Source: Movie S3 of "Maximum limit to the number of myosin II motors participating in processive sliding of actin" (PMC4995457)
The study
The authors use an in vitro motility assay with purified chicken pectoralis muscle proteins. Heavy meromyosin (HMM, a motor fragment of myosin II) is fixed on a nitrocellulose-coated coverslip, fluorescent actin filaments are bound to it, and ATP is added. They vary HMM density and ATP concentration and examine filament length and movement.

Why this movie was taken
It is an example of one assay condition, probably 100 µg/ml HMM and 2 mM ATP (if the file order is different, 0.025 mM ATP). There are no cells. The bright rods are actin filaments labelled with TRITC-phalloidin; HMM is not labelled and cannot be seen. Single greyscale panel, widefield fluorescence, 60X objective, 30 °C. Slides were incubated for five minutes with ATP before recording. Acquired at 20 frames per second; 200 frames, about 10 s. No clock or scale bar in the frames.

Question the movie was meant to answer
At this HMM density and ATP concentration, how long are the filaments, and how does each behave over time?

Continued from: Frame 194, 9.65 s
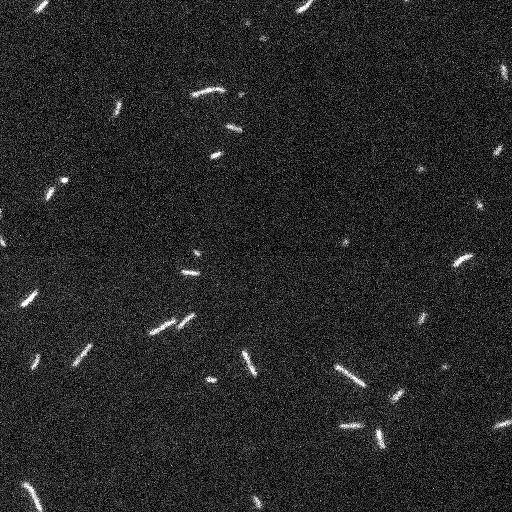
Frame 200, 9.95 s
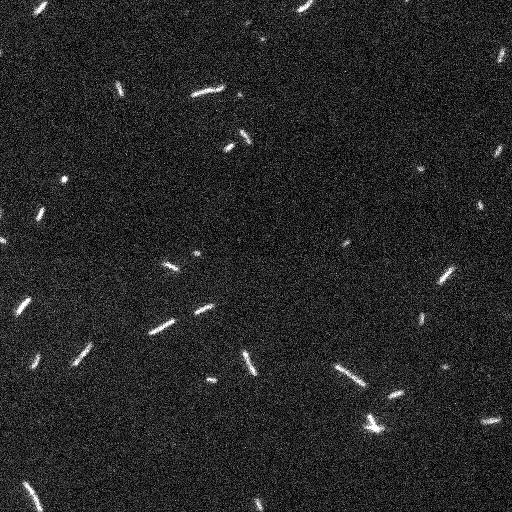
HMM has firmly regained the filament that had hazed out beside the immobile dot: it stays sharp and glides steadily away by about one and a half body lengths, so enough heads hold it to propel it again. The rod that ran alongside the long held rod also pulls clear, turning shallower, while the held rod keeps its place and length, confirming passage without joining.

Two short rods heading across each other's paths touch at 9.75 s and overlap in a bright, branched shape by 9.95 s. Both moved into it, so this is probably another crossing, but the recording ends before they part. A rod near the long held one swings from steep to shallow with little travel, as expected for few attachments.

The upper held rod kinks at one end, while the corner filament relaxes its hook. Over these 10 s, mostly short filaments glide, stall, buckle and recover with no clear break, so any fragmentation producing them probably came earlier.

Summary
Surface-fixed HMM heads bind actin, stroke as they release phosphate and ADP, and detach when ATP binds (known from other work). Each filament's polarity sets its gliding direction, and neighbours here glide in opposite directions, which rules out simple flow. Throughout the 10 s, short and medium filaments glide and turn, led by their fronts, at roughly two to four of their own lengths per second, while around 60% of the trackable objects, the longest rods and most of the dots among them, hardly move at any one time.

Early on, HMM buckles filaments behind slowed or stalled tips. The C forms from about 0.35 s, curls tightly by 0.90 s, turns slowly round its own loop, is held at its front from about 1.25 s and glides away nearly straight by 2.05 s; other buckles release at 1.00–1.50 s. Contacts that could be followed through proved to be crossings (0.50, 2.20, 2.40, 4.30, 8.10 s), both partners leaving with the brightness they brought. Holding is reversible: one filament stalls at 0.90 s, from 1.50 to 3.05 s and again from 5.85 s, gliding in between, and rods held for about 2.4 s and nearly 5 s also start to move. Near 8.70 s one filament hazes out of focus, and by 9.65 s it, or a replacement, is sharp again; briefer blurring occurs near 0.2 and 4.65 s. Held rods bow and relax repeatedly. No clear break was seen.

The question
Partly answered. Most filaments are short, a minority are roughly two to three times longer, and some are near-dots; without a scale bar I cannot give micrometres, and dot lengths are limited by optical resolution. Individual behaviour is clear: steady gliding, lasting hold, temporary stalling, buckling with recovery, pivoting, and occasional loss of focus. The frames at 0.00, 1.60, 3.30, 5.45 and 9.95 s show the same long rods held while short filaments redistribute; 0.50–2.05 s show buckling and release. Length is not decisive: the held group contains both the longest rods and most of the dots, the gliders are mainly intermediate, and some long filaments glide. The movie cannot show whether HMM fragmented filaments before recording. Alone it cannot show how density or ATP changes the outcome either; the companion movie thought to be 0.025 mM ATP has slower gliders, if the scales match, which fits the 2 mM assignment here.

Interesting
1. Held rods bow, then straighten without leaving (3.20–3.70 s; the corner filament repeatedly), and some held filaments later glide. Active heads probably load actin between slow-releasing tethers. The bending and the releases are certain, the mechanism moderately so. In other work, removing ATP-insensitive heads with actin and ATP, or covering them with unlabelled actin, raised the motile fraction, though the first could also slow gliding (PMC6494787). Cover such heads with unlabelled actin here: holding and bowing should fall.

2. Tightly curled filaments survive and straighten. Elsewhere, motor forces buckle and sever actin, less at lower HMM density (PMC7948409). Breaking may therefore need a particular geometry, longer dwell or a weakened site, and phalloidin may protect actin. Survival is clear in the few examples seen; the reason is a guess. Compare curvature and break frequency across phalloidin levels and HMM densities, recording from ATP addition.

3. Gliders cross held filaments, usually with little visible slowing, and some turn on contact or run alongside. Heads probably keep hold of the rider on either side of the crossing. Crossing is certain; guidance is uncertain. Use two-colour actin and compare turning angles and speed at crossings with those on open surface.

